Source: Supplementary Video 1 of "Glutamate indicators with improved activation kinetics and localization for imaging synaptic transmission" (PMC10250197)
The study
The authors engineer variants of iGluSnFR, a genetically encoded fluorescent glutamate indicator shown on the cell surface, and test them in protein, cultured neurons and mouse cortex.

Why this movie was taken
It is part of the tests of the indicator in culture. Living mixed hippocampal and neocortical primary neurons from newborn rats, 14 days after transfection, express variant iGluSnFR3.v857 held in the outer membrane by a GPI anchor. The single grey channel is indicator fluorescence, which is brighter when glutamate binds. Action potentials are blocked with 2 µM TTX, and the medium is a hyperosmotic buffer with 100 mM sucrose; neurons can still release single vesicles spontaneously under TTX. Widefield, one panel, 60× 1.4 NA objective, recorded at 100 frames per second; the file has 350 frames. No clock, scale bar or labels are visible in the frames supplied; playback speed and any processing of the displayed intensity are not stated.

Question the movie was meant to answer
With action potentials silenced, does indicator fluorescence change over time, and if so where, with what size, extent and timing?

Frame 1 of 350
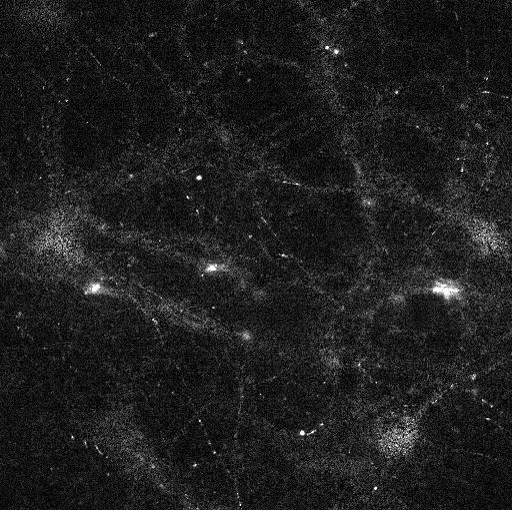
These cultured neurons display iGluSnFR3.v857 on the outer leaflet of their membrane through a GPI anchor, so the indicator senses glutamate outside the cell and brightens on binding it. At excitatory synapses, vesicles normally fuse when an action potential opens presynaptic calcium channels; the released glutamate then diffuses away within milliseconds and is taken up by transporters. Here TTX blocks the sodium channels that carry spikes, leaving spontaneous fusion, usually one vesicle at a time. In other preparations, hyperosmotic sucrose makes such fusion more frequent. The test is whether single packets of glutamate give brief, local brightening, which at 10 ms per frame should be resolvable.

At this moment the neurons show a dim mesh of thin neurites, some beaded like axons with varicosities, plus broad hazy areas that are probably somata or thick dendrites partly out of focus. Three patches along or beside the processes are far brighter and have soft halos, unlike the pinpoint spots elsewhere. They could be glutamate already bound around recent release sites, or simply membrane rich in indicator. One frame cannot separate these: release should fade within tens of milliseconds, whereas dense indicator, and probably many of the pinpoint spots, should persist.

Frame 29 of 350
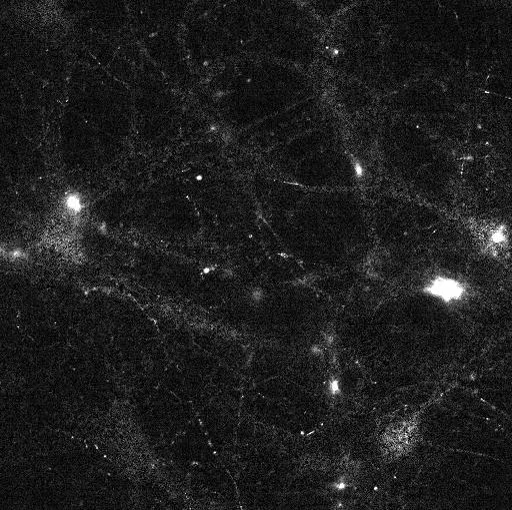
Scattered sites are now releasing glutamate independently, as expected if vesicles fuse spontaneously while TTX blocks spikes. Within 280 ms, local flashes arise along dendrite-like processes and at the edges of somata, and most fade within 20–40 ms; a strong one below the hotspot peaks at frame 9, and a round one on the middle process at frame 14. The soma haze and many pinpoint spots barely change, so the flashes report local glutamate rather than a general shift in brightness or focus.

This settles much of the earlier ambiguity. The patch below the left soma fades to near baseline within 30 ms. The central one dims far more gradually, over the whole interval, with brief re-flashes at 11 and 29; that is too slow for one release clearing, so weak repeated fusion, dense indicator or a drifting display baseline must contribute. The large patch on the right brightens, collapses between frames 18 and 19, then flares wider by frames 24–29. It is probably a hotspot fusing vesicles repeatedly, either at one very active terminal or at several clustered synapses. Glutamate spread and out-of-focus light could both widen its halo, so its size does not give a vesicle count. Sucrose probably raises the rate, but there is no control here.

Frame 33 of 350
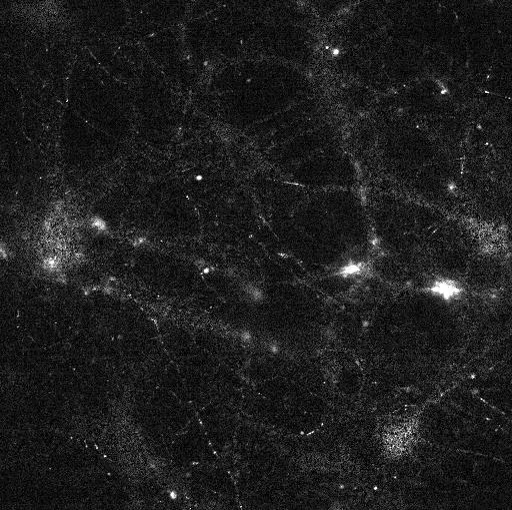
Single release sites now show their time course: glutamate arrives abruptly and clears over the next few frames. Flashes bright at frame 29 on the edges of both side somata and on two dendrite-like segments dim within 10 ms and are almost gone by 20 ms, probably as glutamate diffuses away and unbinds from the indicator. Where processes cross, left of the large hotspot, a new event starts as a compact spot at frame 31, broadens strongly at 32 and is already shrinking at 33. Fusion late in frame 31's exposure, followed by spread, could explain this, as could a second vesicle or a neighbouring synapse.

The hotspot stays broad through frame 31, then contracts without disappearing. Its slower fade fits a larger glutamate load or continued fusion, although display saturation may hide an earlier decline. Another site beside the left soma peaks at frame 32, so these synapses remain unsynchronised, as expected without spikes.

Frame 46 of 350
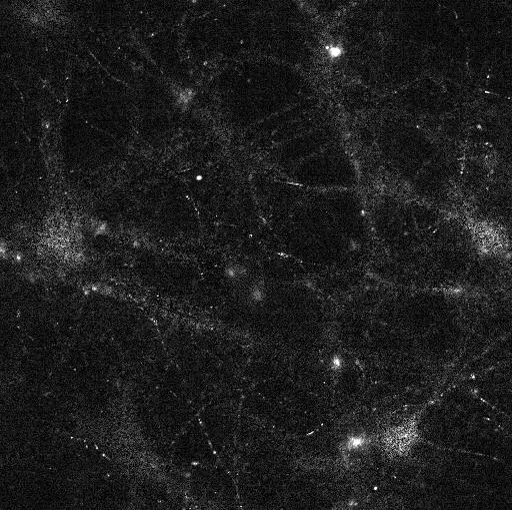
The hotspot terminal, or cluster of terminals, keeps supplying glutamate for about 110 ms more, then falls quiet. Its patch re-broadens by frame 39 instead of shrinking steadily, is still bright at 44, and by 46 has collapsed to a faint spot on a thin neurite. Because clearance and indicator unbinding take only about 20 ms there, repeated fusion now explains the long plateau better than slow decay of one large load, though saturation may hide separate peaks.

Elsewhere, release stays brief and scattered. The event where processes cross is nearly gone by frame 35, when a site at the right soma's edge flashes and largely fades by 37. Two sites along the dendrite-like processes above are bright together at 39 and mostly dark by 42; a shared axon or chance could pair them. A site near the lower soma's neighbouring process lights at 42, dims at 44 and brightens again at 46, probably a second fusion. A new flash has also begun beside that soma, so release continues without visible network-wide synchrony.

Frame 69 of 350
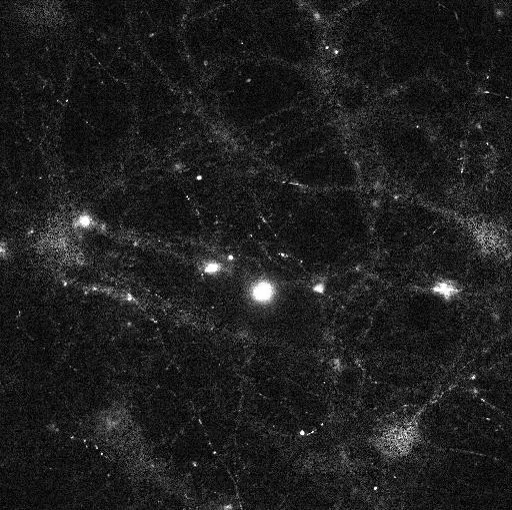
The large hotspot had only paused: after a low spell of about 100 ms, broken by a weak release at frames 48–49, it restarts. Its patch is faint at frame 54, bright by 57, lapses again around 63–64 and is broad at 69, as expected if one terminal or a tight cluster fuses vesicles in bursts. At frame 50 it looks darker than its surroundings, probably from baseline subtraction in the display, so its quiet level is uncertain.

A site on the upper dendrite also sustains release, staying bright from 46 to 57, then shrinking to two persistent specks by 61. The two flashes near the lower soma are gone or nearly gone by 50. Later releases start separately: a strong one on the lower dendrite-like process at 59, cleared by about 62, then one at the lower-left cell's edge at 66–67. By 69 a very strong round flare appears over a faint blur, close to where the middle process flashed at frame 14. Multivesicular release, defocus or saturation could enlarge it. A sharp, halo-free speck at the end of a short neurite, faded away by 46, returns at full size within one frame at 49 and then stays constant, unlike cleared glutamate; it may be an indicator-rich particle, or its dimming may come from the display.

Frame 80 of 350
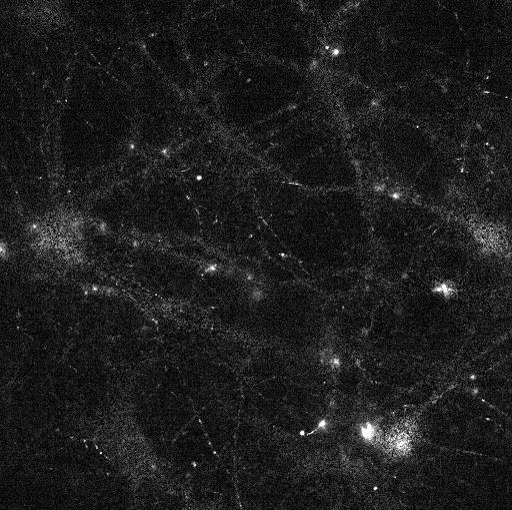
Synapses keep releasing independently, and they now separate into single-shot and repeating sites. The strongest flare collapses by frame 71 and is back to its faint blur by about 73–75. Glutamate there is therefore cleared and unbound within tens of milliseconds, which suits one large, brief release, probably several vesicles or one seen out of focus. The blur that outlasts it matches what was there beforehand, so it is probably defocused indicator rather than trapped glutamate.

The neighbouring site toward the left soma instead stays bright through frame 78 and dims only at 79–80. The right hotspot drops by 71 to about half its level at 69 and flickers there to 80 without going silent; both probably refill their clefts by repeated fusion, the hotspot now sparsely.

At frame 80, release begins beside the lower-right soma and at a nearby thin neurite, both quiet at 78. The adjoining soma surface also brightens, either from spreading glutamate, a second synapse on it, or scattered light. Chance or a shared axon could explain the timing.

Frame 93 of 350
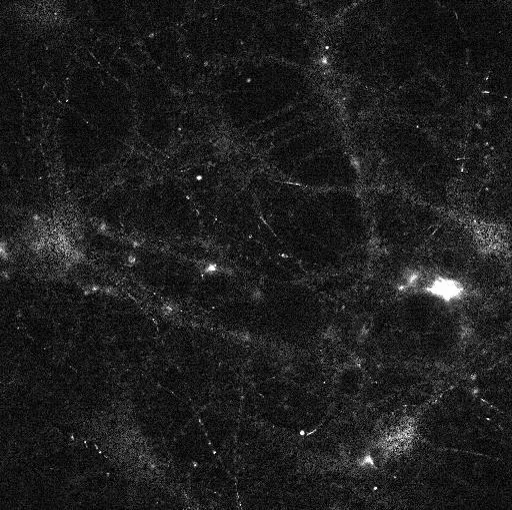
Release sites keep firing independently, and this interval shows glutamate spreading as it clears. Beside the lower-right soma, the compact flash and bright surface patch of frame 80 give way by 82 to a broad, weaker glow over the cell, which contracts by 87. A strong flash on the descending dendrite at 84 likewise becomes a wide, faint blur by 87 and fades further by 89. Both suit glutamate diffusing from its release point and binding indicator at lower concentration farther out, though defocus exaggerates the width.

The hotspot surges by 82 and stays broad through 93, over 100 ms, so its terminals probably keep fusing vesicles. A two-lobed flash beside it, absent at 91, could be separate synapses or overflow along a neighbouring neurite.

The central speck flares at 84–87 and shrinks back by 89, so it marks an active site, not just dense indicator. One of the upper dendrite's two "persistent" specks is gone at 93, so it probably reported release.

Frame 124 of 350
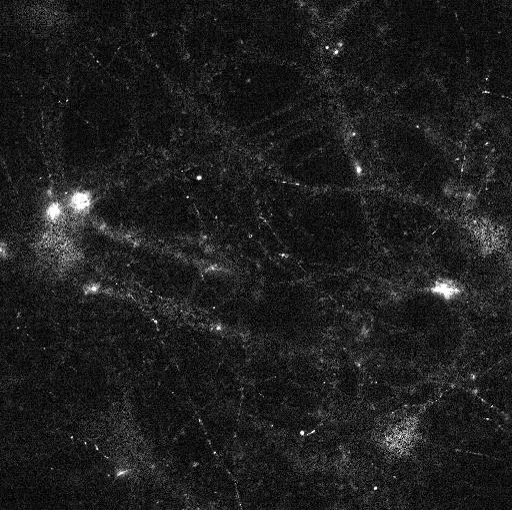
The left soma's inputs now become the most active: a release site on its lower edge fires at frames 113–114 and is silent by 119, when another lights the upper edge. That upper site darkens by 121, then by 124 it, or a close neighbour, is larger and a second strong flash has joined it. The cell's own haze hardly changes, so these are probably separate synapses on its body or the base of a dendrite. Their round, wide halos suit several vesicles, or release out of the focal plane. Chance or a shared axon could explain the pairing.

The hotspot shrinks by 103, falls to a thin streak along the neurite at 109, then refires at 111, in the same frame as a strong flash just to its left, again favouring bursts of fusion over slow clearance. The central site flares at 119–120 and again at 122 and is dim by 124, so it reuses its release machinery within tens of milliseconds. Along the upper dendrite and below the hotspot, different sites flash in successive views, keeping most release scattered, with no network-wide event.

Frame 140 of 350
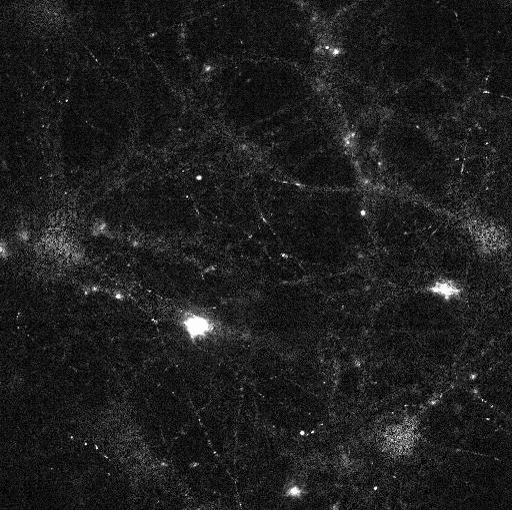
Single packets of glutamate keep reaching different stretches of the same neurons. The two flashes on the left soma's upper edge are gone by frame 127, leaving a faint wide glow over the upper cell that fades by 129, as expected if glutamate spreads and unbinds. A process leaving that soma then lights at 129, the upper edge fires again at 132, and the base of the lower dendrite-like process at 135; each is dark or back to its faint resting spot in the next view. The frame 132 site lies slightly off the earlier pair, so it is probably a neighbouring synapse, though reuse is possible.

At 140 that lower process carries a very strong flare, absent 30 ms before, with a haze along adjoining membrane. A large or multivesicular release is likely, but saturation hides its true size. Two sites on the descending dendrite brighten together at 137 and weaken by 140. The hotspot narrows at 129 yet stays lit in every view, so release there probably continues.

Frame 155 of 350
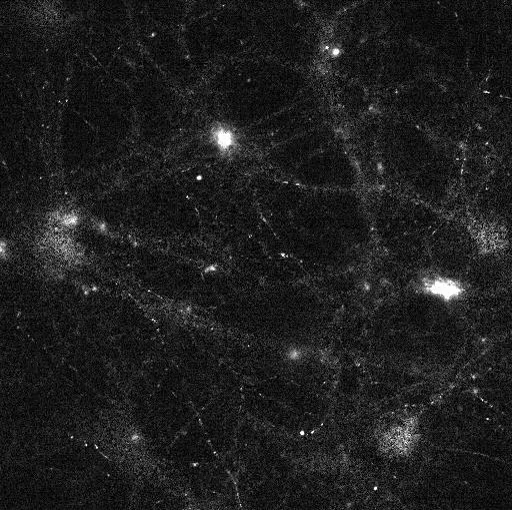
Glutamate from the very strong flare on the lower dendrite-like process now clears, and as it thins it partly reveals the membrane it reaches. By frame 143 the round flare has become a weaker streak along that process, and by 145 a faint haze. This fits glutamate diffusing from the release point and lighting only membrane that carries the indicator, though some haze is resting fluorescence. Small sites at different points along the process then light at 147 and 150, probably separate synapses.

A compact, intense flash at the left soma's upper edge at 147 is gone by 150; weaker activity returns nearby by 153–155. Where neurites cross above, a flash absent at 150 is intense at 153 and has a broader halo at 155, suggesting spread or further fusion. The hotspot stays lit and widens from 153, so its release probably intensifies.

A sharp speck beside the descending dendrite at 140 vanishes by 143, so some halo-free spots are also release, probably in focus and small.

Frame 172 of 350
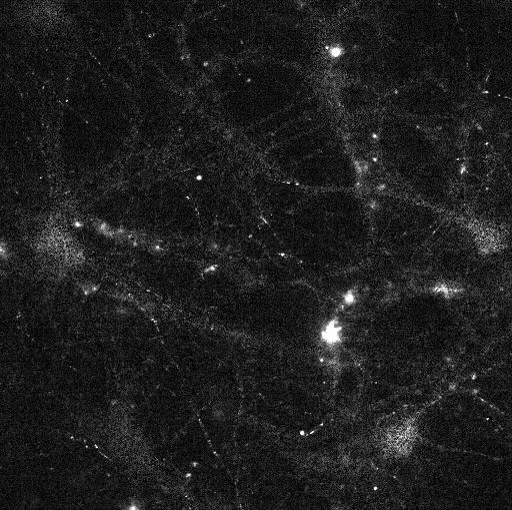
The hotspot's terminals wane while two other synapses release strongly. The hotspot stays broad through frame 166, shrinks by 169 and at 172 is only the thin neurite streak seen in its earlier lulls, so its terminals have probably ended another burst. Two strong flashes, absent at 169 and 170, appear in the same frame at 171 along a process to its left and are still bright at 172. Their separate peaks suggest two synapses, perhaps on one axon; chance could also pair them, and the larger may be multivesicular.

The flash where neurites cross falls to a faint haze by 158, showing clearance within about 30 ms, and a strong flash at the base of the lower dendrite-like process at 159–160 is nearly gone by 163. Farther along that process, a site lit from 159 lapses at 167–168 and refires at 169, and a neighbour beyond it fires at 164–165 and again at 169; both are dark by 172. These gaps show repeated fusion rather than slow clearance.

The bright speck on the upper descending dendrite nearly vanishes at 169 and returns larger at 171–172, so it too probably reports repeated release. Activity remains scattered, without network-wide synchrony.

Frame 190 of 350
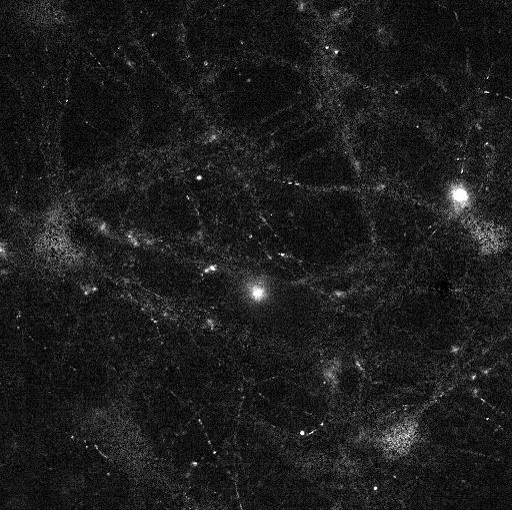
The hotspot's terminals pause only briefly. Their site is dark at frame 173, flickers weakly at 174–175, is lit again by 177–178 and broadens through 187, so a full stop and restart takes only about 40–50 ms. By 190 the site has fallen from near saturation to darker than its surroundings, mostly within 20 ms. Glutamate and bound indicator thus clear there quickly, which again means that its plateaus need repeated fusion. The dark patch, as at frame 50, probably reflects baseline subtraction.

The two strong flashes to its left are gone by 175, leaving faint haze over the branching membrane, and an intense flash on the left soma's upper edge at 173–174 is gone by 178, so even large releases clear quickly. On the process from the left soma, flares at 178 and 181 sit at slightly different points, probably neighbouring synapses. Farther along, a spot weak at 184–187 flares at 189–190 with a wide halo, perhaps a small release followed by a larger one.

A compact flash on a thin neurite at 184 lasts about 30 ms, and a strong one appears beside the right soma at 190. Release remains scattered.

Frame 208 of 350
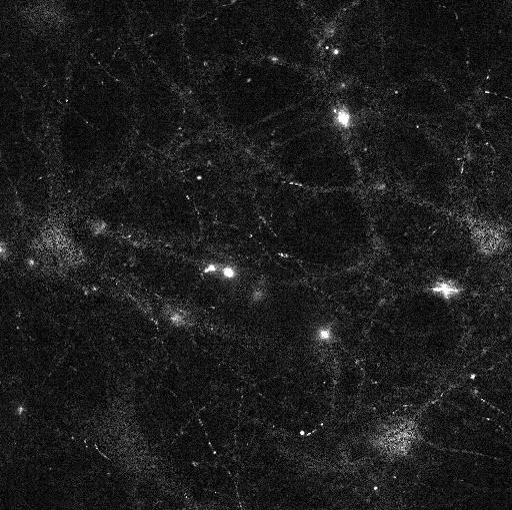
The hotspot's terminals begin another burst: their site, darker than its surroundings at frame 190, is intensely bright by 193, drops to a streak at 194–195, then refires by 196 and stays bright for more than 100 ms. At 208 the patch narrows into a cross with arms, probably because weaker glutamate binding now reveals thin neurites that intersect there. Such a crossing could gather several synapses, which would help explain the sustained activity, though one terminal remains possible.

Elsewhere, release stays brief. The flash beside the right soma leaves only a wide haze by 193, and another at that cell's far edge, intense at 195–196, is nearly gone by 199–200. The site on the left soma's process holds near display saturation from 190 to 195, about 60 ms, then fades toward its resting blur by 199, so its terminal probably fused several vesicles in succession.

The upper descending dendrite's speck flares from 194 to 202, again suggesting repeated release. By 208 several separated sites are bright, including a strong flare lower on that dendrite and a spot beside the central speck, both absent at 207. Most of the network stays quiet, so chance coincidence suffices.

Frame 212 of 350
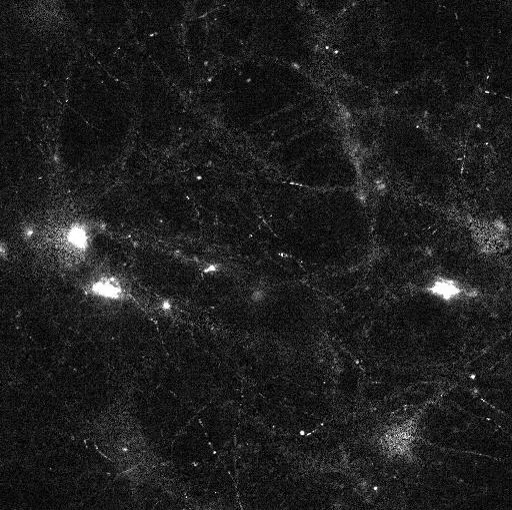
Two large glutamate releases strike the left soma and the base of its lower dendrite-like process one frame apart. The process is quiet at frame 210, then at 211 carries a saturated, irregular flare and a compact spot farther along. The soma's upper edge flares only at 212, with no clear precursor. Each rises within about 10 ms, faster than glutamate is cleared, suggesting near-synchronous fusion of several vesicles or of neighbouring synapses, though saturation and defocus may exaggerate size. The two sites on the process could share an axon, or coincide by chance.

Meanwhile, the spot beside the central speck fades to a blur by 210 and is almost gone by 211, leaving the speck lit. The descending dendrite's flare holds through 209, then gives way to a weaker glow farther along the shaft by 211–212. That fits glutamate spreading over indicator-bearing membrane, but small clustered spots at 210–211 suggest further release there too. A flash over the faint lower-left cell, absent at 208, peaks at 209 and is nearly gone by 211. The hotspot widens again by 210, so its narrowing at 208 was only a dip.

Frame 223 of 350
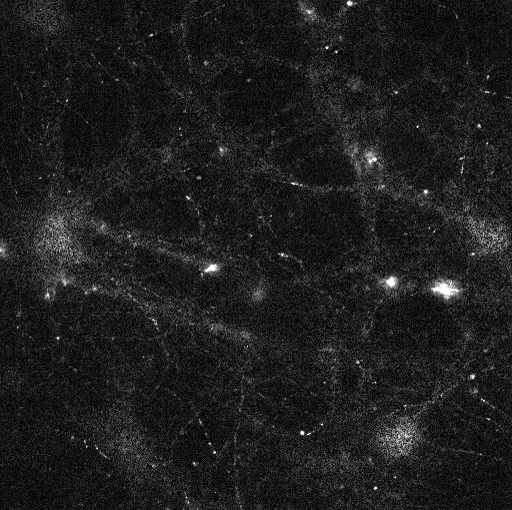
The two large releases at the left soma and lower process clear within about 40–50 ms. The soma flare first grows to its widest at frame 213, one frame after it appeared, so glutamate was still arriving or spreading. By 214 the process flare breaks into small clustered spots along the membrane, either several active synapses or uneven indicator-bearing membrane, while the soma flare is still intense inside a wider glow. The process flare is reduced to faint residue by 216; the soma's glow shrinks through 216 and is faint by 217–218. This fits spread, dilution and unbinding.

Release then moves to other sites. Two strong flashes, absent at 214, are bright near the process's far end at 216; the upper dims first, by 217, and both are nearly gone by 219. Their unequal decay suggests separate synapses. A compact flash at 219 lies within the earlier flare's footprint, so a site there may have refired. Different points along both left processes light at 221, with no steady progression suggesting a travelling wave.

The hotspot narrows but stays lit. The site beside it, faintly active at 214, fires strongly at 223, so it probably releases independently rather than merely receiving overflow.

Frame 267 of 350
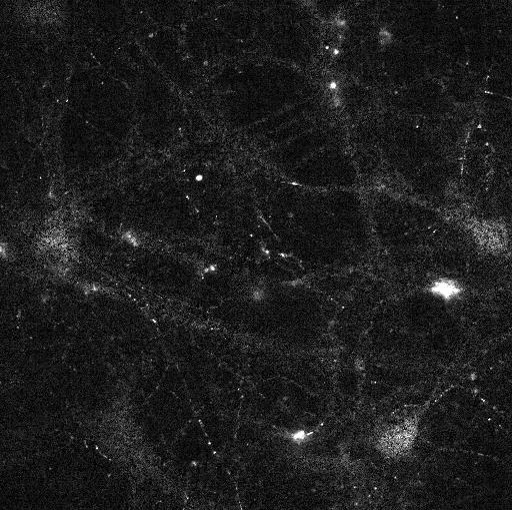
The hotspot's terminals stop and restart release once more, while a neighbouring site shows that it fires independently. A flare to the hotspot's right, as strong as the hotspot itself, appears at frame 229 and fades over 232–235, yet the hotspot stays broad through 234. The hotspot then collapses within 20 ms, is dark at 237, and is bright again by 240. It swells by 260, sags at 263–266 and partly recovers by 267, probably through another burst of repeated fusion.

Elsewhere, each moment lights different sites: the lower-right soma at 233–234; the lower-left cell from 242 to 247, long enough to suggest several fusions; the neurite crossing at 246; and a cell at the upper-left corner at 252. On the lower process a distal flare at 254 is joined by one nearer the soma at 255, so nothing travels outward from the cell. The neurite-end speck is engulfed by a flare at 265–267. None of these is network-wide.

The round, halo-free spot in the upper centre, steady since frame 1, has been fading since about 190; it disappears by 241, then returns at full size within one frame at 242 and stays constant. Glutamate release and clearance would not fade so slowly and then hold so steadily, so it is more likely an indicator-bearing particle or compartment, perhaps with its dimming caused by the display.

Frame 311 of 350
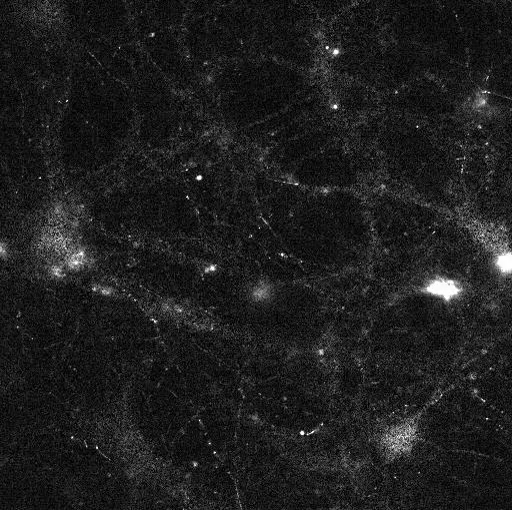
The hotspot's terminals falter for about 110 ms, then sustain their strongest release of this interval. Their patch shrinks by frame 276, is dark at 280–281, only a streak at 282, and refires at 287; after weakening at 291–295 it grows broader and stays so through 311. The dark gap shows that glutamate can clear between bursts, so the renewed plateau again suggests repeated fusion. While the hotspot is dark, a site to its left flares strongly at 280–282, so the two release independently.

Elsewhere, synapses along one stretch of dendrite release close together in time. Two strong flashes and a weaker pair mark the descending shaft at 303–304; all are absent at 302 and gone or nearly gone by 311. Dim membrane between them favours separate synapses over spread from one source; a shared axon or chance could pair them.

Large releases also light a neurite crossing in the upper centre at 288–290, where an earlier flare arose at 153, and the right soma's far edge at 311. The crossing's glow shrinks steadily and is gone by 296, so at least one active synapse lies there. The round upper-centre spot stays compact and nearly constant for 700 ms after its sudden return, strengthening the case for a particle. Release remains local.

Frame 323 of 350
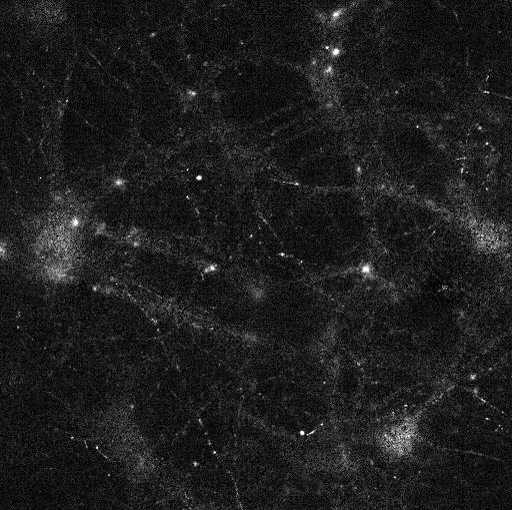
The hotspot's terminals end their long burst by tapering off: their patch stays broad through frame 317, shrinks at 319, is a streak by 321, and at 323 is again darker than its surroundings. The flare to its left, absent at 313 and very strong at 315, collapses to a speck in a thin haze by 317, and the right soma's flare is nearly gone by 313. Those large releases clear within about 20 ms, so the hotspot's slower decline probably reflects fusion becoming sparser, although saturation hides when it began.

Release then recurs near the left flare, as a compact spot at 323 slightly offset from it, probably a neighbouring synapse. At the left soma's lower edge a site appears at 319, swells at 321 and is gone by 323, as if several vesicles fused in close succession. Two sites on the lower process are lit together at 317–319 and fade by 321; a shared axon or chance could pair them. By 323 small spots line the upper descending dendrite, and release remains local.

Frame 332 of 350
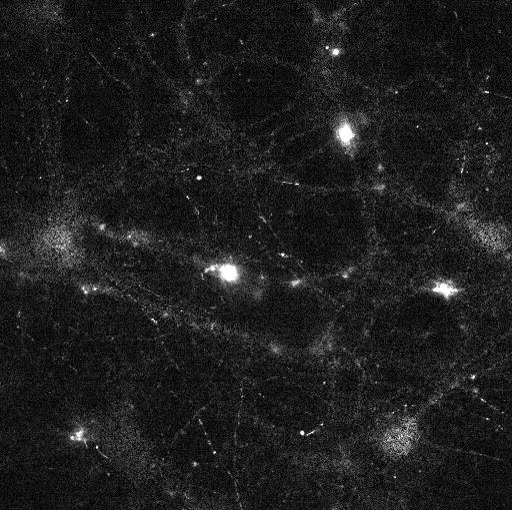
The hotspot's terminals restart within 20 ms of their quiet, dark state: the site is bright by frame 325, weakens at 327, swells at 329, narrows at 331 and is still lit at 332. This uneven output again fits repeated fusion. A spot to its right at 325 is nearly gone by 326 while the hotspot stays bright, so that is probably a separate synapse.

After a quieter spell at 327–329, two large releases occur. The descending dendrite flares by 331 and keeps a wider halo at 332, suggesting glutamate spread or further fusion. Beside the persistent speck on the left soma's upper process, an intense flare appears at 332, absent 10 ms before; probably several vesicles fused nearly together, though saturation hides the amount.

Two spots on the lower process at 331 are reduced to faint residue by 332, when a cluster over the faint lower-left cell brightens. Several sites thus coincide, but much of the network stays dark, so chance could account for it, with shared axons possible for some pairs.

